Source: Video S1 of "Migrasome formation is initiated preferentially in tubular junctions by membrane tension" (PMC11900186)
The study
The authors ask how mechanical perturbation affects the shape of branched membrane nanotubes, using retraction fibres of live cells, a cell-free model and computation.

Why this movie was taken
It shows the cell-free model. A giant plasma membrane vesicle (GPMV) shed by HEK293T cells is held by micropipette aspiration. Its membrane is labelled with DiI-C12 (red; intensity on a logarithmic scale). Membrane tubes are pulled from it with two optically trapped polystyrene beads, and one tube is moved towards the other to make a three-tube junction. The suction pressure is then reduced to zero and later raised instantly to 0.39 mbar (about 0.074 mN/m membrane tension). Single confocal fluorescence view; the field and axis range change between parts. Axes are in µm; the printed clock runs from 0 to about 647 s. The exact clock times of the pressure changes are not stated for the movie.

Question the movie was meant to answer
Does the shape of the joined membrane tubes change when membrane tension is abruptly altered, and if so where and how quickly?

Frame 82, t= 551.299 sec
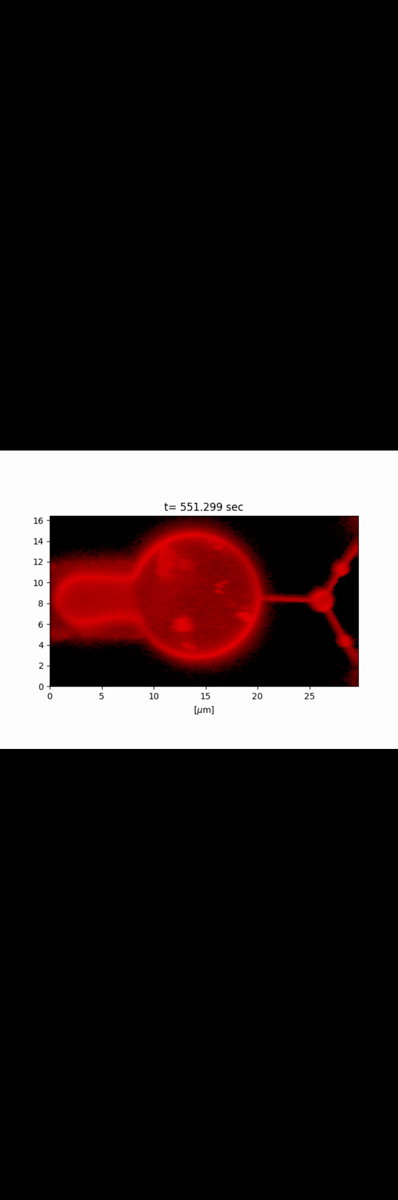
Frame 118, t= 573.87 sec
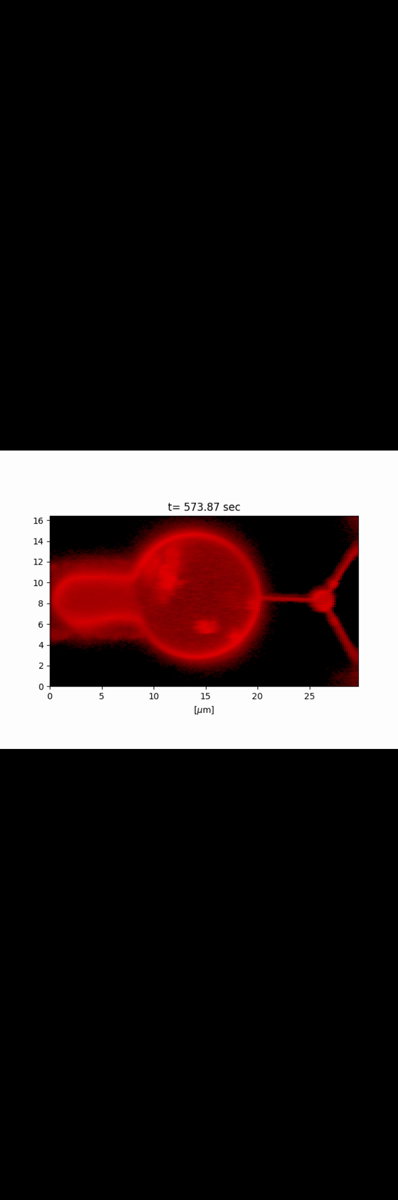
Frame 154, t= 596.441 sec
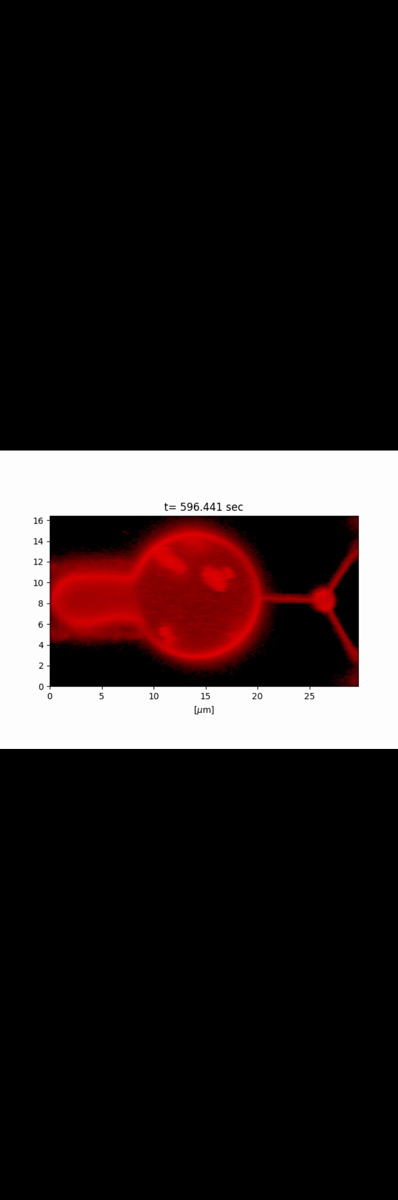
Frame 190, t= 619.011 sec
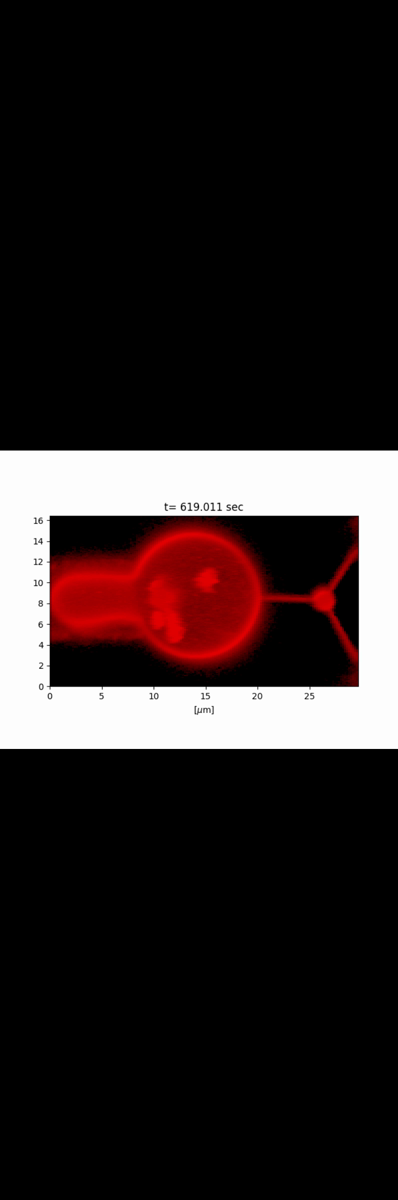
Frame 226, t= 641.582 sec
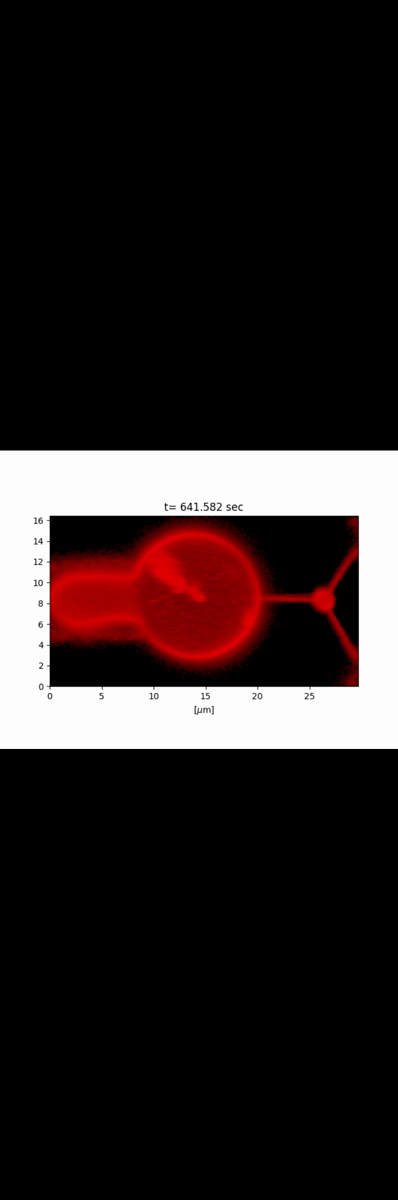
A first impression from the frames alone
The junction stays swollen for about 96 s after all branch bulges have gone, as if a swollen node is a preferred or stable shape. Seen: the junction is unswollen at 545.7 s, swollen at 551.3 s, and still swollen at 647.2 s with at most a few per cent loss of apparent width, whereas the branch bulges last about 28-34 s. The swelling is round rather than a triangular web between the tubes. Known: standard tube theory predicts only uniform thinning at higher tension once fluid has drained. Inference: the junction could be a local energy minimum for a bulge, or trapped fluid draining through a very narrow stem. In cells, the first option would make branch points natural sites for swellings on retraction fibres after a tension jump.

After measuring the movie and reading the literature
Swollen branch point outlasts the arm swellings
In this one recording, a sudden rise in membrane tension makes the branch point of three membrane tubes swell, and that swelling outlasts two smaller swellings on the arms, as the authors report and largely explain by fluid that can leave only slowly.

What cannot be tested comes first: there is one movie, one junction and one tension step, with no slow ramp, no altered stem, no lipid-only vesicle and no recording to the end. The cause of the long life therefore stays inferred.

When tension on branched tubes rises abruptly, the tubes would become thinner but the fluid inside cannot leave at once. In both scans before the change the branch point is flat. In all 18 unique scans after it (551.3-647.2 s) there is a round bulge about 2 um across as displayed. Two smaller bulges, one on each outer arm, move towards the junction, from 3.4 to 1.8 um and from 4.3 to 2.1 um by 573.9 s, shrinking on the way, and are gone by about 579.5 s. The first reader's observation is confirmed, with the addition that the arm bulges travel inwards. The junction was 2.2±0.8 % larger in the second three scans than in the first three, but this began before the arm bulges arrived, so merging was not resolved.

After 574 s the junction's radius falls by 4.5-5.7 % at fixed display levels, and the method recovers an artificial 10 % shrinkage. That result is not fully secure. Rim and core brighten while the upper arm and stem dim, and letting the level follow each gives anything from -6.6 % to -1.4±0.9 %, the last not significant. A loss of 1-7 % is the safe statement.

The reader offered an energy minimum or trapped fluid. In the authors' model these are one account: junction-only bulging has the lowest pressure when volume is fixed, and exchange with the reservoir should remove it. It is a preferred site, not shown to be a permanently stable shape. My estimate of flow of plain water through the stem gives 2.3-5.7 % in 96 s for one reasonable choice of rigidity and size, but other choices give 0.1 % or complete emptying. It shows that water alone could be slow enough, not that it is. The authors' proposal of protein resistance is not decided.

The source paper already says that tubule bulges are less stable, merge with the junctional bulge, and relax over minutes, citing this video; Figure 4B shows the run to the merger. Figure S1 reports junction bulging in 16 of 16 runs, without time courses. The nearest other paper, PMC9950420, gives a 29 s mean life for single-tube swellings without tetraspanin 4. The contrast with more than 96 s here is a lead from one unmatched run. What remains new is only a size curve. The finding is ordinary and already explained.

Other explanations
1. Bulge stable indefinitely although open to the vesicle. For: present in 18 of 18 scans; shrinkage is only -1.4±0.9 % under the upper-arm correction. Against: 4 of 5 ways of setting the level in a check show significant shrinkage; theory expects removal on exchange. About 8 %.
2. Extra hydrodynamic resistance from proteins on the inner face, the authors' own proposal. For: their empirical lower bound was only seconds. Against: plain water could be slow enough, but rigidity and tube radius were not measured here. A possible addition to the best explanation, about 35 % that it matters.
3. Protein or lipid enrichment holding the node. For: TSPAN4 stabilises single-tube swellings (PMC9950420). Against: no TSPAN4 transfection described in the source Methods; one dye, so untestable. About 8 %.
4. Artefact. Persistence as a display or repeated-frame artefact: under 2 %. Slow shrinkage as focus or brightness change: about 30 %, because tubes dim while rim and core brighten.

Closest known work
Nearest: PMC11900186 (source, opened). Same run, same stability ranking, minutes-scale relaxation and slow volume exchange. Left over: only a junction size curve from one run.
PMC9950420 (opened): same assay on a single tube; without TSPAN4, swellings last 29 s on average in HEK293T vesicles (73 s NRK), at least 6 times longer with TSPAN4 in HEK293T; swelling arises because volume falls only slowly by flow into the vesicle. Differs: no junction.
PMC7617726 (review, opened): repeats the junction preference, citing the preprint.
PMC3211838 (search hit only, not opened): nanotube size and bilayer junction mechanics.

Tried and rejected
Uniform bleaching: does not fit, rim and core brighten, although the upper arm and stem dim. Duplicate frames: only the 18 unique scans counted. Claim that the junction certainly shrinks: narrowed after brightness corrections gave -1.4 to -6.6 %. Claim that arm bulges were tracked to 1.5 um: withdrawn, window edge. Claim that merging caused the 2 % rise: withdrawn, the rise precedes arrival. Checks used a pixel scale 6 % wrong; a check's arm lines were off-axis and its drainage code failed at emptying; redone in a check. GPMV control in a check failed numerically; redone in a check. True tube radius: unresolved.

